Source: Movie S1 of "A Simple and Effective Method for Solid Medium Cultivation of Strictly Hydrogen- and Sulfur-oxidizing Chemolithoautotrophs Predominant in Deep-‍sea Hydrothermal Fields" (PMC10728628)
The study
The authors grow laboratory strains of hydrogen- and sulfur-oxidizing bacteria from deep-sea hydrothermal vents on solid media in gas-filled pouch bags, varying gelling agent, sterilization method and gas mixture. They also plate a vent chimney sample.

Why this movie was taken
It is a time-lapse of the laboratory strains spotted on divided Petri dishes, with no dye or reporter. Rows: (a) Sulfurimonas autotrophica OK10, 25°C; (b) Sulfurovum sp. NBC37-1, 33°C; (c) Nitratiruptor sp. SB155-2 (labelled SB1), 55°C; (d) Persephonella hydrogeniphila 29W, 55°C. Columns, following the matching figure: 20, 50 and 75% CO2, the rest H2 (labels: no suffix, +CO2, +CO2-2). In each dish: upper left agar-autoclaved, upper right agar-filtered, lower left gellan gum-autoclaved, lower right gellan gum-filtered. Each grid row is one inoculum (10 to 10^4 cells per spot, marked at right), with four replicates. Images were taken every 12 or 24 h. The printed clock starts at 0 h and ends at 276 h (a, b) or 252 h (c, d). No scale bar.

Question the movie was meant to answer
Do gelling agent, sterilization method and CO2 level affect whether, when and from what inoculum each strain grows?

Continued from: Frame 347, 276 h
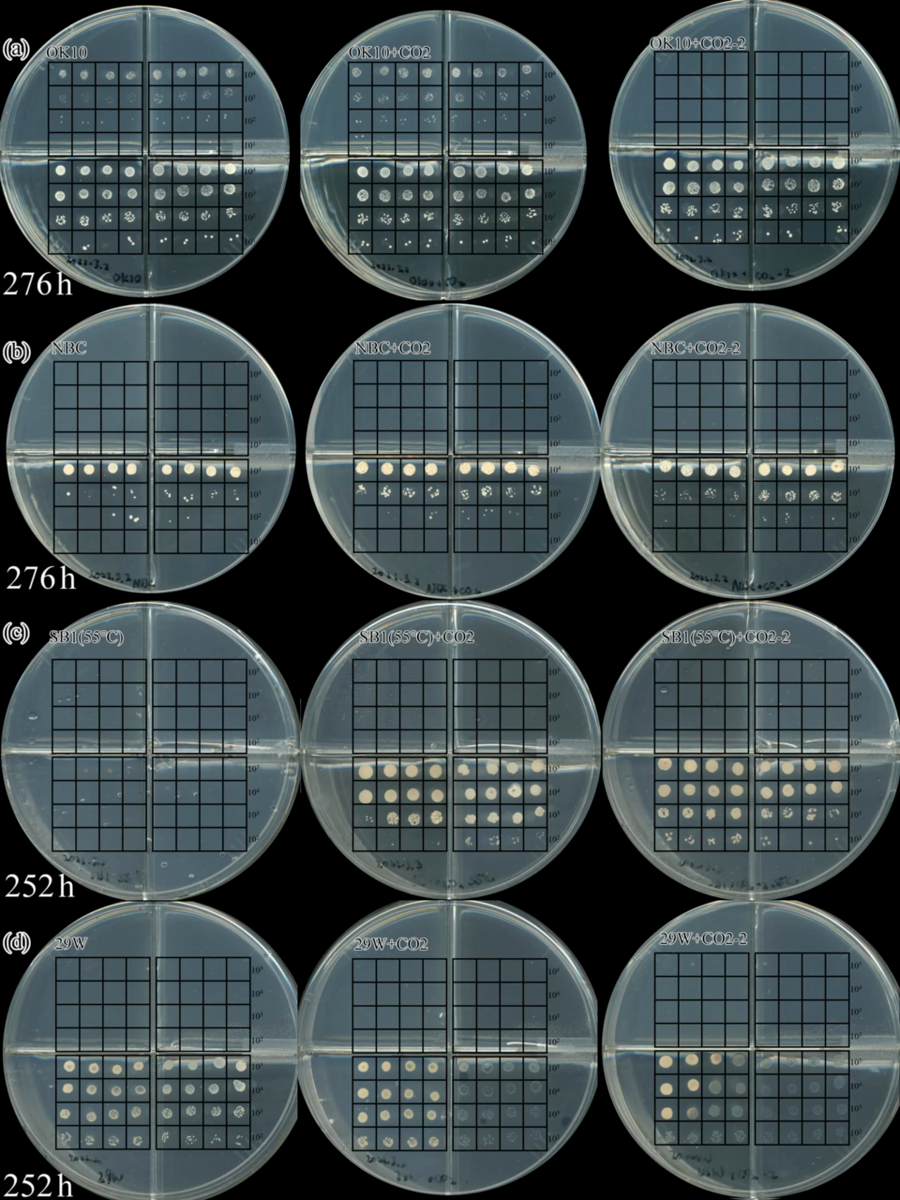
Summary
These four vent bacteria fix CO2; three can use H2, whereas *Sulfurimonas autotrophica* OK10 is described as oxidizing only sulfur compounds, with oxygen (PMC3035374). Each spot tests whether surface cells can divide until their mass scatters light. All squares were essentially clear at 0 h. *Nitratiruptor* appeared first, by 12 h on gellan at 75% CO2; its dense lawns plateaued by about 60–84 h while sparser colonies kept enlarging. *Persephonella* formed gellan lawns by 36 h at all three gas levels, but many thinned at 50 and 75% from about 60–84 h. *Sulfurimonas* appeared on gellan by 36 h and on 20% CO2 agar by 60 h, with sparse agar colonies there by 84 h and at 50% by 108 h. *Sulfurovum* was slowest: barely detectable at 60 h, clearly growing by 84 h, with sparser founders plain by 132–156 h and still enlarging at 276 h. Each tenfold dilution generally delayed visibility until spots broke into separate colonies, so very few cells can found colonies and a crowd is probably not required. Views taken just after the clock changes still show the previous photographs; otherwise timing is limited by the 12–24 h imaging interval.

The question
Partly answered. Gelling agent matters most: gellan supports all four strains, while only *Sulfurimonas* visibly grows on agar, later and only at 20 and 50% CO2 (60 h onward). CO2 effects depend on strain: *Nitratiruptor* built lasting lawns only at 50 and 75%, with faint films at 20% that faded after 48 h; *Sulfurimonas* starts earliest at 20%, though its gellan yields nearly converge; *Persephonella*'s lawns last best at 20%; *Sulfurovum* founds more colonies at 50 and 75%. Sterilization effects are smaller and depend on strain and gas: filtration speeds *Sulfurimonas* on 20% agar and helps sparse *Nitratiruptor* at 50% but not at 75%, while *Persephonella* keeps dense lawns at 50% only on autoclaved gellan. Smaller inocula appear later; the densest spots held 10^4 cells for *Sulfurimonas* and *Sulfurovum* but 10^5 for the other two. CO2 and H2 vary together, and replicates share one dish, so the gas effect's cause and reproducibility remain open.

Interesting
1. *Persephonella* lawns faded, then on autoclaved gellan at 75% CO2 turned opaque again outward from one corner, crossing dilution rows (84 to 204 h), while lawns at 20% hollowed out late (252 h). A local moisture or gas gradient, sulfur deposition or regrowth could explain the spread. The pattern is fairly certain, the cause is not. Raman spectroscopy, viable counts and a rotated spot layout would separate these.

2. *Sulfurovum* at 20% CO2 forms dense lawns but few colonies below them, some as strong in the third dilution as in the second (156 to 276 h). Low survival of single cells fits better than cooperation; moderately sure. Live imaging of single cells and more replicate spots, with viable counts of the inoculum, would test it.

3. Agar and high CO2 together block *Sulfurimonas*, though it tolerates each alone. Acidification may worsen an agar-borne inhibitor; in nitrifiers, toxic substances from autoclaved gelling agents can be washed out (PMC13584200). The block is clear in one dish, the mechanism a guess. Washed agar, pH buffering, and varying CO2 at fixed H2 would test it; transfer to gellan would reveal dormant survivors.

